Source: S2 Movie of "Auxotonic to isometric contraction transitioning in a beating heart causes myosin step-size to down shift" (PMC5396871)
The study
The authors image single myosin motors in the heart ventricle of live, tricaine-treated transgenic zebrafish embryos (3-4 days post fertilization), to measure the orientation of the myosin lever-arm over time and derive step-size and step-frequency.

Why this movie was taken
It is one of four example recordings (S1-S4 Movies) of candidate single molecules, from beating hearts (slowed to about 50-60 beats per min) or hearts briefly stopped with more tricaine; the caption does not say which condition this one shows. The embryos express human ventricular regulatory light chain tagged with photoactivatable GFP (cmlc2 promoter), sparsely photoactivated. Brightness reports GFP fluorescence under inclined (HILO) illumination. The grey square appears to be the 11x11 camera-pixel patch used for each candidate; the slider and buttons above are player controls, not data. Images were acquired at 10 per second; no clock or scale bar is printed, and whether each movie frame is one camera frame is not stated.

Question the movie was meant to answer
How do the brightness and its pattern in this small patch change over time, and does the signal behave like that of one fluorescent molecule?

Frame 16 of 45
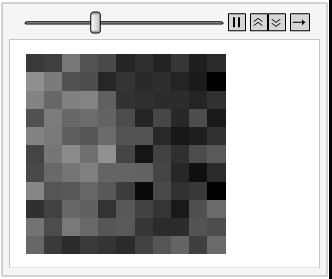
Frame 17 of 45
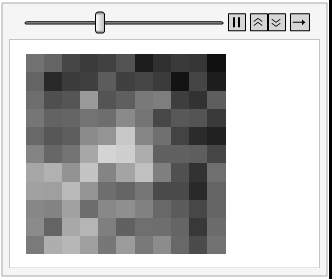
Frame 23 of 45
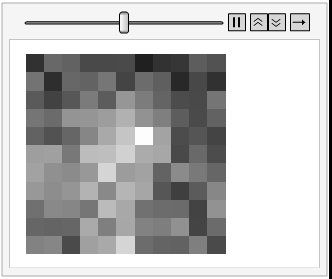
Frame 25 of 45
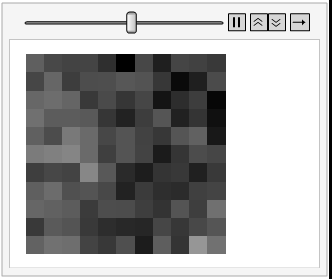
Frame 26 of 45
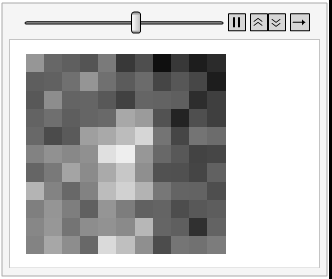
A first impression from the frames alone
A second site keeps returning to the same pixel and sometimes stays lit when the central candidate is dark. Seen: this pixel, or a group including it, stands out in frames 17, 27, 31, 32, 33, 36 and 41. It also stays brighter than its immediate neighbours in dim frames 25, 35 and 43, when the centre shows no clear spot. It is the brightest point of the patch in frame 32, with bright neighbours. It is not obvious in frames 3, 39 and 40. My notes treated these appearances one by one, first as noise and later as a neighbour, and did not connect them. Established: a lever-arm swing of nanometres cannot move light two camera pixels. Inference: this may be a second tagged myosin that leaves focus at a different phase from the candidate, or a camera pixel with high gain. If it is an emitter, the patch would not be a clean single-molecule record, and its overlapping light could imitate a dipole rotation of the centre.

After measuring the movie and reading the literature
Side pixel brightens often; second molecule not shown
In a tiny movie meant to show one glowing heart-muscle motor, one pixel beside the main spot is among the four brightest in 10 of 45 frames, but the tissue shifts sideways when the picture dims and no test shows that this light is a second molecule.

The movie is meant to show one fluorescent cardiac myosin in a living zebrafish ventricle. The first reader saw a second bright site, two pixels left and one below the centre, that returned and sometimes survived when the candidate went dark.

Three tests that would settle this are missing or came out against a second molecule: no dark frames or same-sensor-pixel recordings exist, no bleaching step was demonstrated, and the apparent switch-on after about frame 15 is not significant once all pixels and times are searched (p 0.26 to 0.59).

The return is seen. The pixel stands above its neighbours in 7 of 7 listed bright frames and is in the patch's top four in 10 of 45 frames. Noise simulations give any off-centre pixel that many in 0.7% to 2.5% of runs, also when residuals keep neighbour correlation. None of three other movies does so at this position, though they do not share its sensor position. Yet it beats its neighbours in only 25 of 45 frames.

The dark-phase survival has an ordinary alternative. In the seven dim frames the pixel has a spot-like excess in 6 of 7 (27.8+/-7.0), which at first favours the reader. But the whole tissue pattern is then displaced about two pixels left and at least three up, while averages of seven bright frames move half a pixel at most; S1 is also displaced in its dim frames. A camera pixel therefore views different tissue in those frames. The paper itself describes blurred, moving phases.

In the whole record, a second spot fitted over a cubic background averages zero, although injected constant emitters a quarter as bright as the candidate were recovered. An intermittent emitter lit in 12 of 45 frames at amplitude 40 should have averaged 10.8 rather than -2.6. The late rise is too confined to one pixel for a spot, with the caution that the pixel was chosen for brightness.

Several measurements oppose my reading: the top-four count, uncorrected persistence and onset (p=0.003), extra fluctuation, and fluctuations shared with neighbours. Motion explains little in bright frames. A weak intermittent emitter remains at 17%; lasting steps of 20 would be missed.

I infer structured, moving background plus noise and selection at about 70%. The cause is not proven, and I did not test whether fitted dipole orientation is affected. The hazard of uneven background is already in print. The S1 File plots could not be displayed. This concerns one pixel in one example movie, not the paper's data set.

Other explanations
1. A dim or intermittent second tagged myosin, about 17%. For: all items listed as against the best explanation, and the dim-frame spot amplitude 27.8+/-7.0. Against: zero mean spot amplitude, no corrected onset, free two-emitter fits put no second bright-phase source there, tissue displaced in dim frames. Sensitivity: an injected lasting step is detected 82% of the time at amplitude 40, 27% at 30, 3% at 20; the candidate is about 60 in bright frames. An equal steady emitter switching on is disfavoured; a weak one is not excluded.
2. The candidate itself displaced onto or towards this pixel, about 10%, mainly for dim frames. For: one-emitter dim fits place it at rows 4.6-5.4, column 3.0-3.2, and a check. Against: the best whole-pattern shift would put it higher than that, and the bright-frame shift is at most 0.5 pixel; the core does not fall consistently when the target rises (slopes -0.14 and 0.06).
3. High-gain pixel, about 3%. Against: negative early excess, shared fluctuation. Untested directly.

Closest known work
Nearest opened: PMC3035662 (passages): dipole pattern fitting in muscle fibres; says fitting may be hindered by a spatially uneven background. Same hazard; differs in not being this beating-heart patch.
PMC4892436 (passages opened): same tag and method in zebrafish skeletal muscle; sparse expression reduces contaminating background. Same concern, different muscle.
PMC10724183 (title and opening only): overlapping emitters bias localisation when the emitter number is wrong. General.
PMC6760159 (title and opening only): multiple-emitter fitting tool. 
The paper itself, PMC5396871 (opened), already reports blurred moving phases. Left as new: only the measured dim-phase displacement of two example patches, a detail of that reported motion.

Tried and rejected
Fixed split at frame 15 gave family-wise p=0.009, but the split was chosen from these data. Second Gaussian over quadratic background gave t=4.45 at target, with 20 positions higher, and vanished with cubic background. Quadratic dim-frame amplitude 33+/-4 is inflated by an edge; the cubic value is 27.8+/-7.0. Free two-emitter fits prefer two components in bright averages, but near rows 8.6-9.5, columns 4-5, or as degenerate pairs. Ring-based coherence ranked target first of 49 but is confounded by gradients. A different pixel (row 8, column 3) changed late, p=0.035, so the background itself may change. In S1 the same patch coordinates topped one change-point test (p 0.027) but not with bright frames and plane removal (0.66).

